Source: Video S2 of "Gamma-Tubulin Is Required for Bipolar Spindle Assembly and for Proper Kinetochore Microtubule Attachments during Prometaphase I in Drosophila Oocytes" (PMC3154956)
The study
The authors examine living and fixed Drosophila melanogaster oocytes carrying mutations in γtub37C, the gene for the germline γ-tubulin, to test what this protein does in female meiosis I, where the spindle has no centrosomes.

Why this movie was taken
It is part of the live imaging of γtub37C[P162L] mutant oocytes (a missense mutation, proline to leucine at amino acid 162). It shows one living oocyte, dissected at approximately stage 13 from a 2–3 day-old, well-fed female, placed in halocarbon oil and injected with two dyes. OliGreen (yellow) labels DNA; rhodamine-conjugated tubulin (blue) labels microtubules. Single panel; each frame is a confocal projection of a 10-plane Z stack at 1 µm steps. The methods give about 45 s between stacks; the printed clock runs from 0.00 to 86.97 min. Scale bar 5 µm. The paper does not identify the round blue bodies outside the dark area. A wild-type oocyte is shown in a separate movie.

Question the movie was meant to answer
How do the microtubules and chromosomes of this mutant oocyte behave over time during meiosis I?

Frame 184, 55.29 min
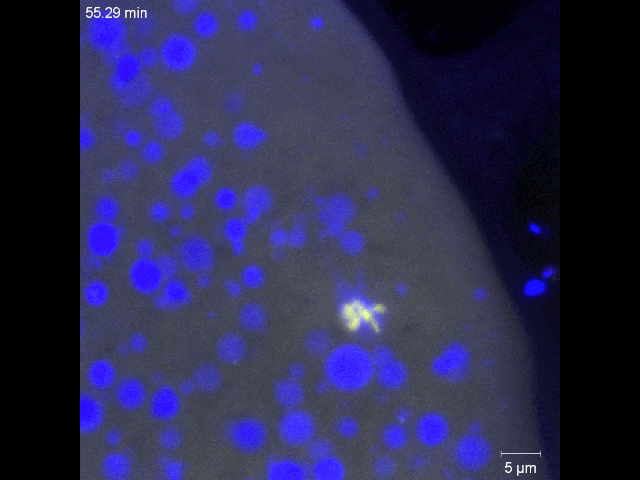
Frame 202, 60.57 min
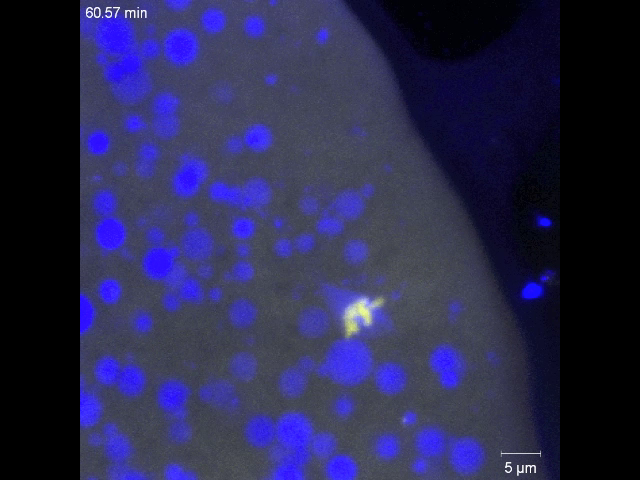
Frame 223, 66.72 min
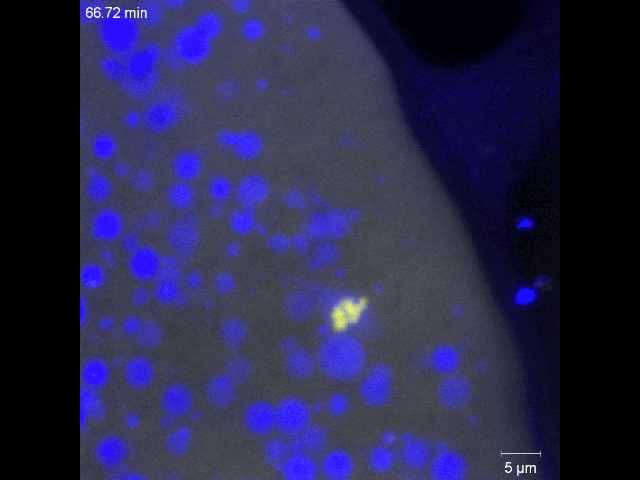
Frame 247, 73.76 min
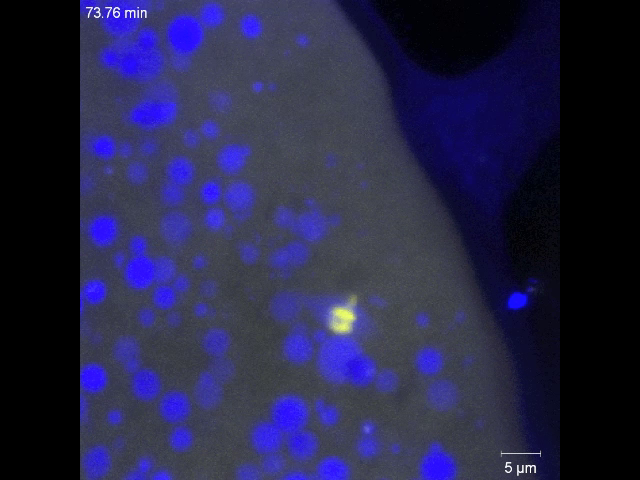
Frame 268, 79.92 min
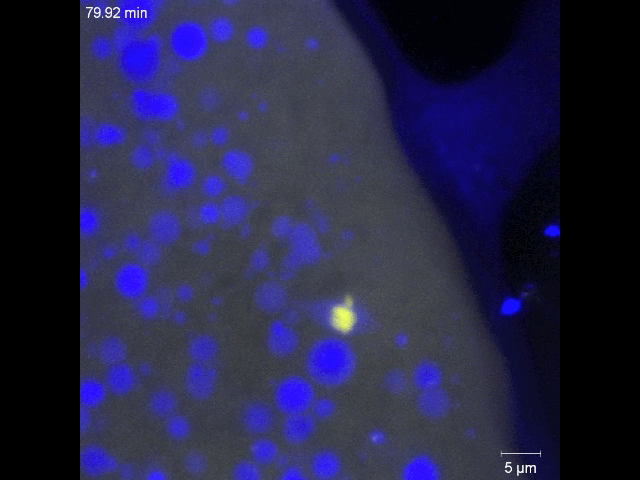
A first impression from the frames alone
The spindle comes to rest against a large granule and ends up lying tangent to it. Between about 50 and 55 min the centre-to-centre distance between the chromosomes and the large granule falls from roughly 12 to 6-7 µm (my estimate from the scale bar). It then stays near 5-6 µm to the end while both drift together. The leading half, which pointed at the granule, becomes short and blunt. By about 80 min the spindle axis lies roughly at right angles to the line joining chromosomes and granule. The notes attribute the turn to unequal microtubule forces. A simpler guess is steric: a pole driven into a stiff body is blunted, and the spindle rolls until it fits alongside. If so, part of the apparent orientation and pole-focus defect would be a collision, not a direct effect of the mutation. Shared drift explains the later co-movement, so adhesion is not shown. The projection hides whether the two touch in depth.

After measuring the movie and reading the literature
Mutant spindle settles beside a large storage granule
In one mutant fly oocyte the drifting spindle meets a granule about 6 µm wide and ends up lying alongside it; the same spindle had turned and frayed before this meeting, so a collision is not required for the defects, but one oocyte cannot show whether it fixed the final position.

The tests that would settle cause cannot be run here: there are no Z planes, and there is only one encounter, in 1 of 4 movies. What follows is a description of one oocyte.

A fly oocyte builds its first meiotic spindle without centrosomes. In γtub37C[P162L] oocytes the authors report that this spindle wanders, turns, and loses and regains its poles. The first reader asked whether, in Video S2, a collision with a large storage granule made it turn and blunt.

The encounter is there in projection. Chromosome-to-granule distance falls from about 13 µm before 49 min to 6.2 µm at 57 min and then stays at 4.5-6.3 µm. The edge gap stays near 0.5 µm for 30 min, with meaningful overlap in 1 of 35 images. Granules do cross one another in projection, which favours similar depth, but the granule dims as they meet and contact remains inferred. The axis swings from pointing at the granule to nearly tangent by about 66-69 min and holds for 17 min.

Three things speak against a collision being necessary. The spindle had already turned about 35-40° in the same sense between 20 and 36 min, then reversed. The mutant spindle in Video S3 turned about 90° by the authors' account with no granule of this size seen against it. The lower pole was frayed or blunt earlier and refocused beside the granule; the paper reports that refocusing. Smaller granules lay near the poles in these comparison stretches, so they are not free of obstacles.

Other measurements favour the steric idea. Turning was fastest, 6.5°/min, just as the pole reached the granule cluster. My automatic Video S3 rates looked similar but overstate that turn; the authors' angles give about 2.6°/min early on. The pause at tangency is flatter than the slow stretch in Video S3. A small granule near the pole was displaced more than two neighbours, with a tracking caveat. The granule may well have set this spindle's resting angle.

Shared movement is not evidence of sticking: flow-corrected steps were already correlated before contact, 0.55/0.45 against 0.53/0.70 after. Wild type does not help, because its granules are small and its spindle does not wander.

Large organelles are already known to hinder spindle orientation in human epithelial cells (PMC6855566), and volume exclusion by yolk organelles is supported for worm meiotic spindles (PMC13692239). At most this is a new single-oocyte case of a known kind. A useful test would relate turning and stopping to nearest-granule distance in three dimensions across many mutant oocytes.

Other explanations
(A) Steric collision was the main cause of this one turn and resting angle: about 30%, n=1 and untested. FOR: 34 of 35 images lack meaningful projected overlap although granules overlap each other in projection; fastest turning comes as the pole reaches the granule cluster; the small granule moved 4.9 µm down and 2.9 right, flow-corrected, in 5 min, against 2.2 down and about 0 for two neighbours (tracker may switch after merging near frame 187); plateau at tangency. AGAINST: earlier same-sense turning, turning in S3, refocusing beside the granule. As a general cause of the mutant phenotype: not testable from one oocyte, thought unlikely.

(B) Shared cytoplasmic shear carries granule and turns spindle: about 7%. FOR: neighbours move relative to the large granule; residual steps correlate even before contact. AGAINST: chromosomes move about 6 µm relative to local flow.

(D) Adhesion or microtubule pulling: about 3%; co-movement does not distinguish it.

Separate question, (C) no contact in depth: about 20%. FOR: Z planes unavailable; granule brightness fell 250 to 213 at 55-62 min while the scene 95th percentile fell 228 to 217. AGAINST: near-absence of overlap, nearly constant outline.

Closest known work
Nearest: PMC6855566 (opened at passages): giant late endosomes or drug-induced vacuoles physically hinder mitotic spindle orientation in epithelial cells. Same: large round organelle limiting spindle angle. Differs: mitosis in human Caco2 cells, many cells and a perturbation test. PMC13692239 (preprint, opened at passages): supports volume exclusion by packed yolk organelles pushing the C. elegans meiotic spindle outward. Same: oocyte spindle and yolk. Differs: bulk packing and position, not one granule and angle. PMC3154956 (source, opened at passages): same motility and refocusing, no granule mention found. PMC3022845 and PMC2615114 (opened for keywords, nothing relevant returned). PMC10284390 (search hit only). What is left as new: one possible instance of a single granule stopping a drifting acentrosomal fly spindle.

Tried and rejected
The argument that the contact-phase rate is unexceptional was withdrawn: the automatic S3 angles exceed both the authors' figures and the angles visible in a check. Moment-based axis was contaminated by merged granules, so a fan profile was added; both share the trajectory with 10-20° scatter. Dense optical flow returned nothing; granule linking replaced it and is rough. Adhesion from co-movement was rejected. Granule deformation was not measured. The wild-type axis fit failed after frame 97. Video S4 was not measured. Nine literature searches (38 include ten queries at most) returned no report of a fly meiotic spindle stopped by a single granule; weak evidence of absence.

